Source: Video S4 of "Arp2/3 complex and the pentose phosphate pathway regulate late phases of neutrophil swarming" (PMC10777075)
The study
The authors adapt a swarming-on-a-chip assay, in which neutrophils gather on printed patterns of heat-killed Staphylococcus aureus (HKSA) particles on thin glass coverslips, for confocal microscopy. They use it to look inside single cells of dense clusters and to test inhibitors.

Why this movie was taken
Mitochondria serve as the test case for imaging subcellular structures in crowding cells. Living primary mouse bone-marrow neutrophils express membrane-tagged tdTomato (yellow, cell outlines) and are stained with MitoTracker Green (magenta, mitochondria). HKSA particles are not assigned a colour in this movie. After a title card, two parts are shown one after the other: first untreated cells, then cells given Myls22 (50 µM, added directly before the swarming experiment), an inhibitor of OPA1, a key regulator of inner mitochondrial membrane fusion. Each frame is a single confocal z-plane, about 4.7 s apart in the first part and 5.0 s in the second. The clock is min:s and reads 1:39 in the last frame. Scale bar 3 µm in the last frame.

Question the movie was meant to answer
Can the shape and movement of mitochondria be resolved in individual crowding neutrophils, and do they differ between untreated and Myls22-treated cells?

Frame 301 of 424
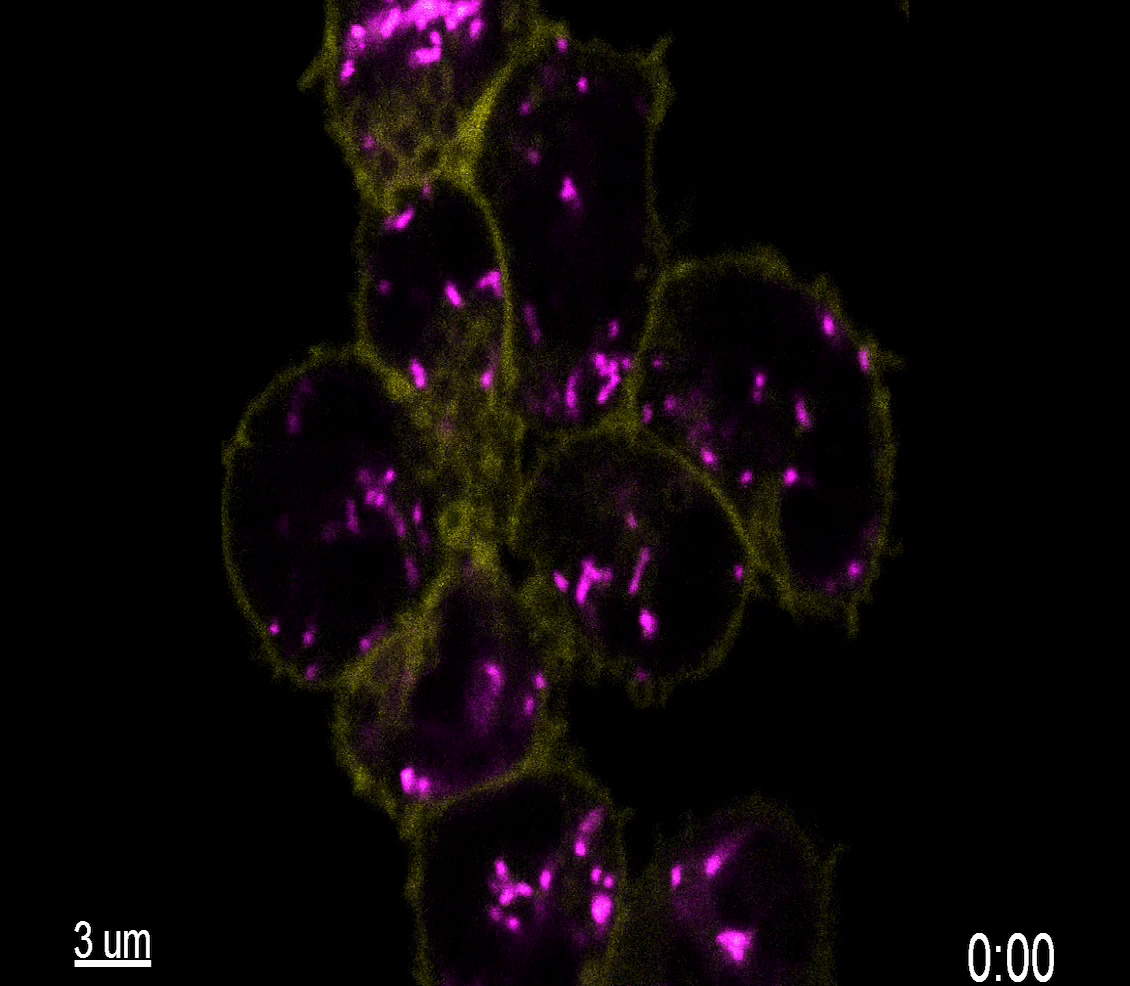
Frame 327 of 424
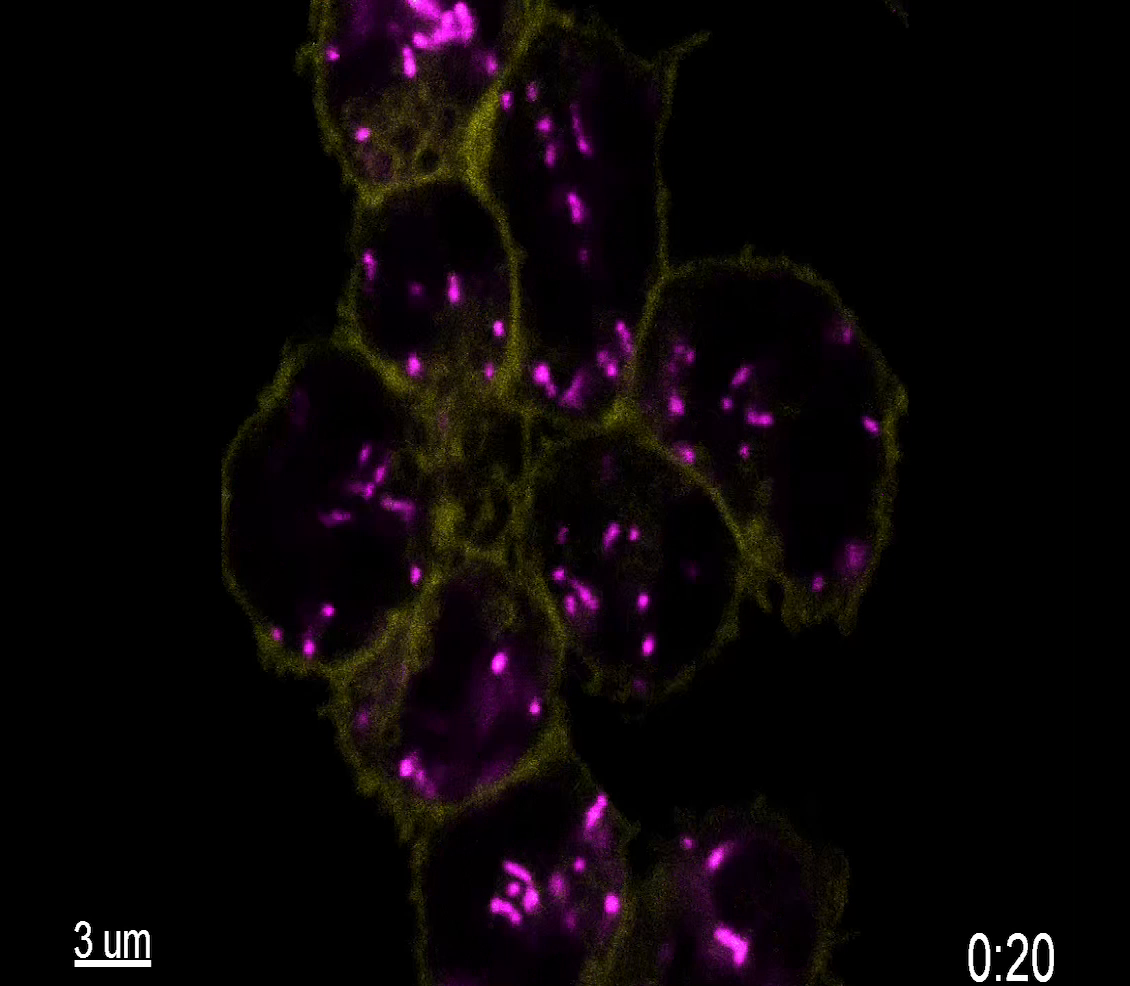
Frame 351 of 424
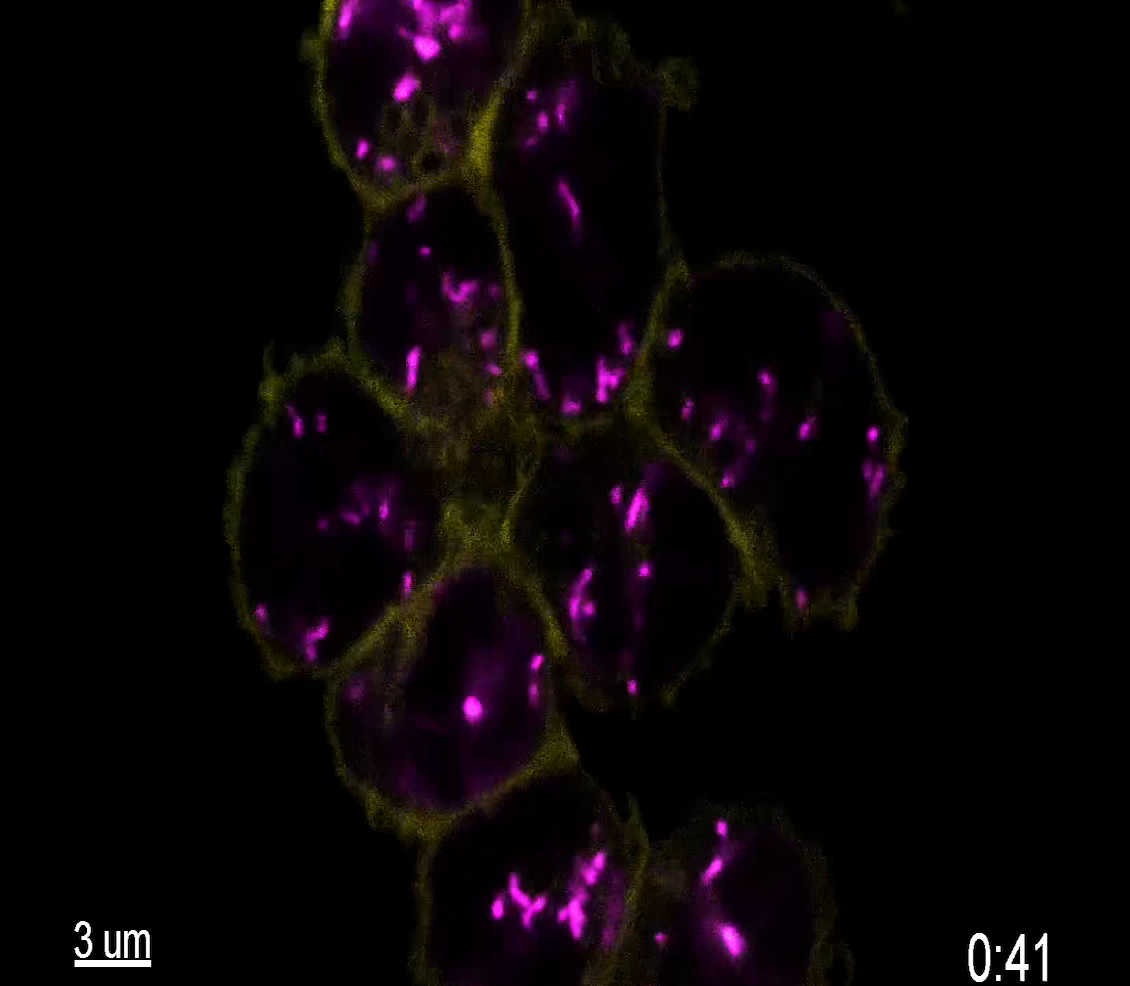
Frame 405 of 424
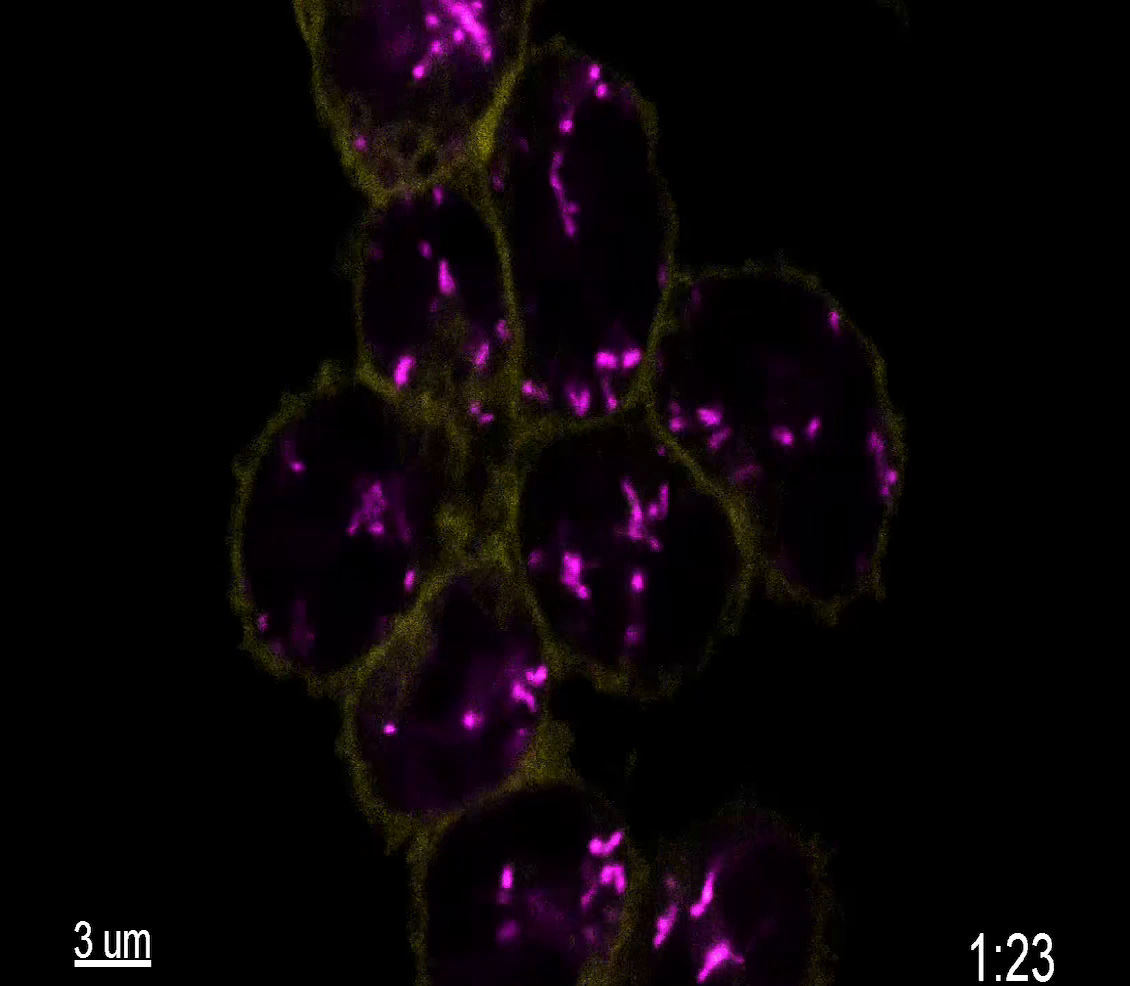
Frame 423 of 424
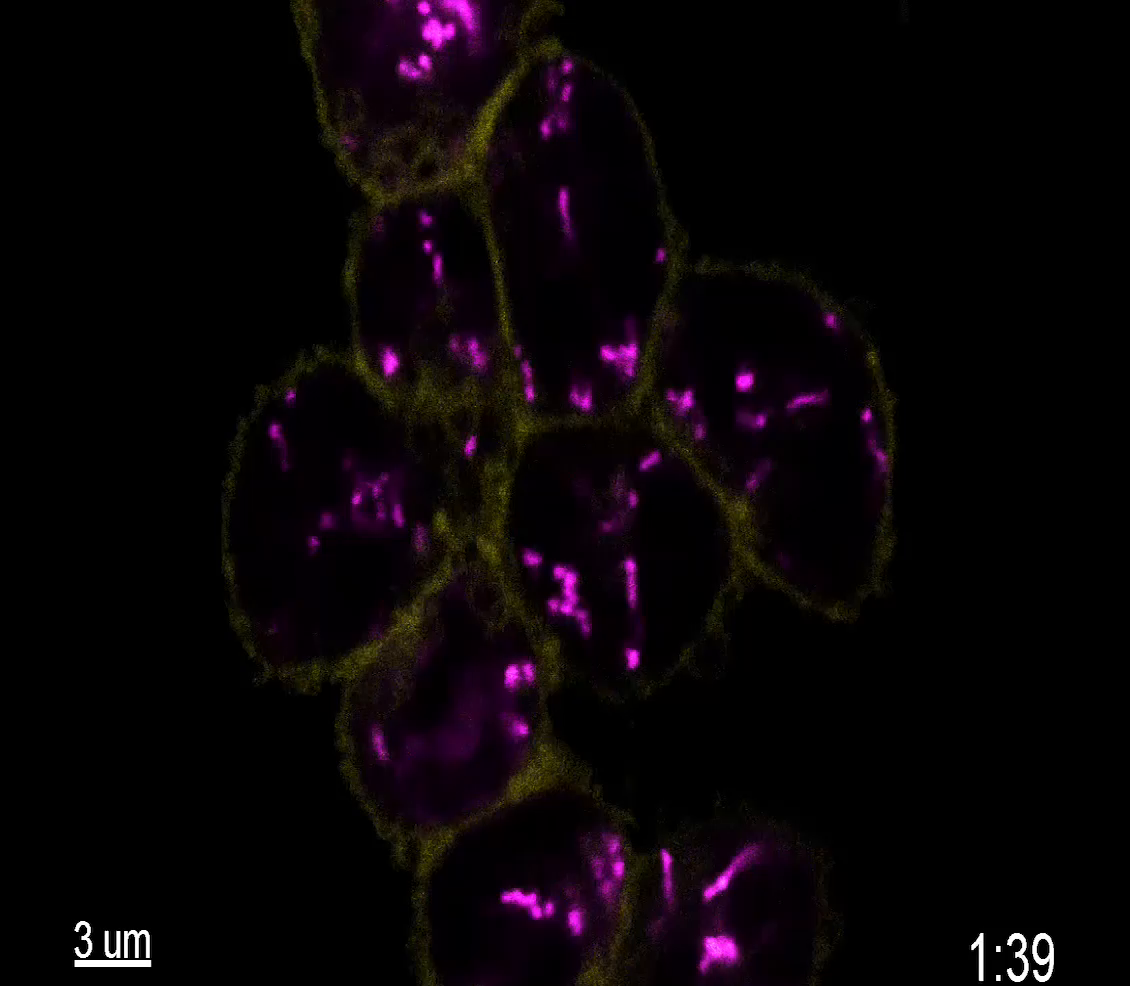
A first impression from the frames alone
Short mitochondria stay in one row for over a minute despite OPA1 inhibition. Seen: dots and rods lie loosely in line from 0:00 and form a clear row about 5 µm long from 0:30 to 1:39. Members fade, brighten and join into rods, but the line itself stays. Randomly scattered fragments should not hold a line while a cluster in the same cell keeps reshaping. Inference: the row may be confined by a nuclear lobe, share one microtubule, or be separated matrices inside a continuous outer membrane, as expected if inner but not outer fusion is blocked. The last option would mean matrix-stain 'fragments' overstate division. A thin beaded tubule partly out of plane remains possible.

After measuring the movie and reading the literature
Mitochondria squeezed into a gap beside the nucleus
In one drug-treated neutrophil, short mitochondria keep appearing along one narrow strip between two dark zones, probably parts of the nucleus, so they look lined up although most members of the line come and go.

A neutrophil's nucleus is large and folded into lobes or a ring, and mitochondria must fit into the cytoplasm left over. In this one cell that is probably enough to explain the row. No nuclear stain was imaged with the mitochondria, so the explanation is inferred.

The first reader saw short mitochondria holding a clear row from 0:30 to 1:39 despite OPA1 inhibition. The alignment is real: over 20 time points objects keep within a lateral SD of 0.28 µm along 4.8 µm, while the neighbouring cluster spreads 0.53 by 0.75 µm. But a row of three or more objects is present at only 6 of 20 time points, and 2 of 14 from 0:30 on. One anchor dot is there at 20 of 20; the middle empties at 7 of 20 and refills. What lasts is a lane with changing occupants.

The lane has a dark area on each side. Mitochondria visited 75% of the strip at some time, but 0% and 9% of the flanks, and the internal-membrane haze is far lower in never-visited than in visited areas (0.20 against 2.76). The edge of the right dark area, measured above the row in the other channel with mitochondria masked, moves with the row, also step by step (Spearman 0.83-0.85; changes 0.57-0.59). Nuclei in Video S5 are ring-shaped or lobed with slits. I therefore favour a cleft between parts of the nucleus, at about 75%.

Several results limit this. A clear two-sided lane occurs in 1 of 7 cells tested. Haze is lower in mitochondria-free areas in 6 of 7 cells, but one Myls22 cell shows no difference. Dots were found in the right half at 9 of 20 time points, at least twice well inside. An untreated cell lines mitochondria along a smooth dark edge by eye, though its line is less straight.

The bolder reading, separate matrices inside one outer membrane, needs an outer-membrane marker. Gap signal exceeds the flanks at 19 of 20 time points, and collinearity is borderline (p = 0.05-0.09), but haze and common movement in a lane predict both. A tubule partly out of plane, or one microtubule, stays possible and untested.

The paper shows what appears to be the same cell in Figure 2B without comment and measures only fragment area. The nearest paper opened reports fragmented, dispersed mitochondria in Opa1-knockout neutrophils, fixed and without rows. The first reader's nuclear option is supported, its outer-membrane option is not, and 'random fragments cannot hold a line' fails when the available space is itself narrow. This is one cell in one plane, of low interest.

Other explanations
1. Separate matrices in one continuous outer membrane (about 5%). Untested: no outer-membrane marker or photoactivation. For: gap signal exceeds both flanks at 19 of 20 time points, and within-frame scatter is 0.231 µm against 0.279 shuffled, p = 0.05, or p = 0.09 without tilt correction. Against: out-of-focus mitochondria or dye haze in the lane give the same gap signal, the gap peak was chosen from the data, and common movement of the lane gives collinearity. The anchor stays at 20 of 20 while the middle empties at 7 of 20.
2. One thin tubule, partly out of plane (about 15%, for parts of the row). Untested: needs a z-stack. For: members fade, brighten and join. Against: long empty stretches at 0:41-1:13.
3. One shared microtubule (about 15%, can act inside a lane). Untested: no tubulin marker, no nocodazole. For: rods lie near the lane axis (median angle about 11 degrees, n = 29), but many cluster rods are near-vertical too. Weakly against: Opa1-knockout neutrophils lack microtubule networks after activation; Myls22 may differ.
4. Drift, scan or compression artefact (under 3% for the row). Compression blocks do affect the dark areas, so absolute haze values are not exact.
5. Light-induced pearling (about 2%): not seen with MitoTracker Green in the fibroblast study.
Percentages overlap because 2 and 3 can act inside a lane.

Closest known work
Nearest opened: PMC6063938 (passages). Opa1-knockout mouse neutrophils have fragmented mitochondria spread through the cytoplasm and no microtubule network on activation; resting controls have perinuclear mitochondria. Same: loss of OPA1 function, neutrophil, position relative to the nucleus. Different: genetic loss, fixed cells, no row followed in time. Left as new: only one live example of short mitochondria keeping to a lane, with turnover.
PMC5472732 (opened, passages): inner-compartment constriction independent of the outer membrane in neurons; Opa1 knockdown lowers its frequency and duration but not its probability. Relevant to the continuous-outer-membrane idea and not in its favour.
PMC11853634 (opened, passages): phototoxic pearl-necklace mitochondria in fibroblasts, absent with MitoTracker Green.
PMC7491649 (opened, passages): MFN2 loss clusters mitochondria in neutrophil-like cells.
PMC13627768 (not opened, search abstract only): review of pearling.
Exclusion of mitochondria from the nucleus is general knowledge. My 10 searches found no paper on rows between nuclear lobes in live neutrophils; that is a limit of the search, not proof of absence.

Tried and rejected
Drift or scan-column artefact: rejected. Gap signal as proof of a continuous tube: rejected, not separable from haze. Within-frame collinearity: borderline, p = 0.05-0.09. Flip-and-shift shuffles as evidence of nuclear exclusion: withdrawn, they show only persistent positions. Lane in every cell: rejected, 1 of 7. Haze lower in all dark areas: failed in 1 of 7. Upper mitochondria moving with the row: no correlation (-0.18, p = 0.43). A straight row in the untreated round cell: not found, fit residuals 0.5-1.5 µm, so that cell is a control for edge-lining by eye only.

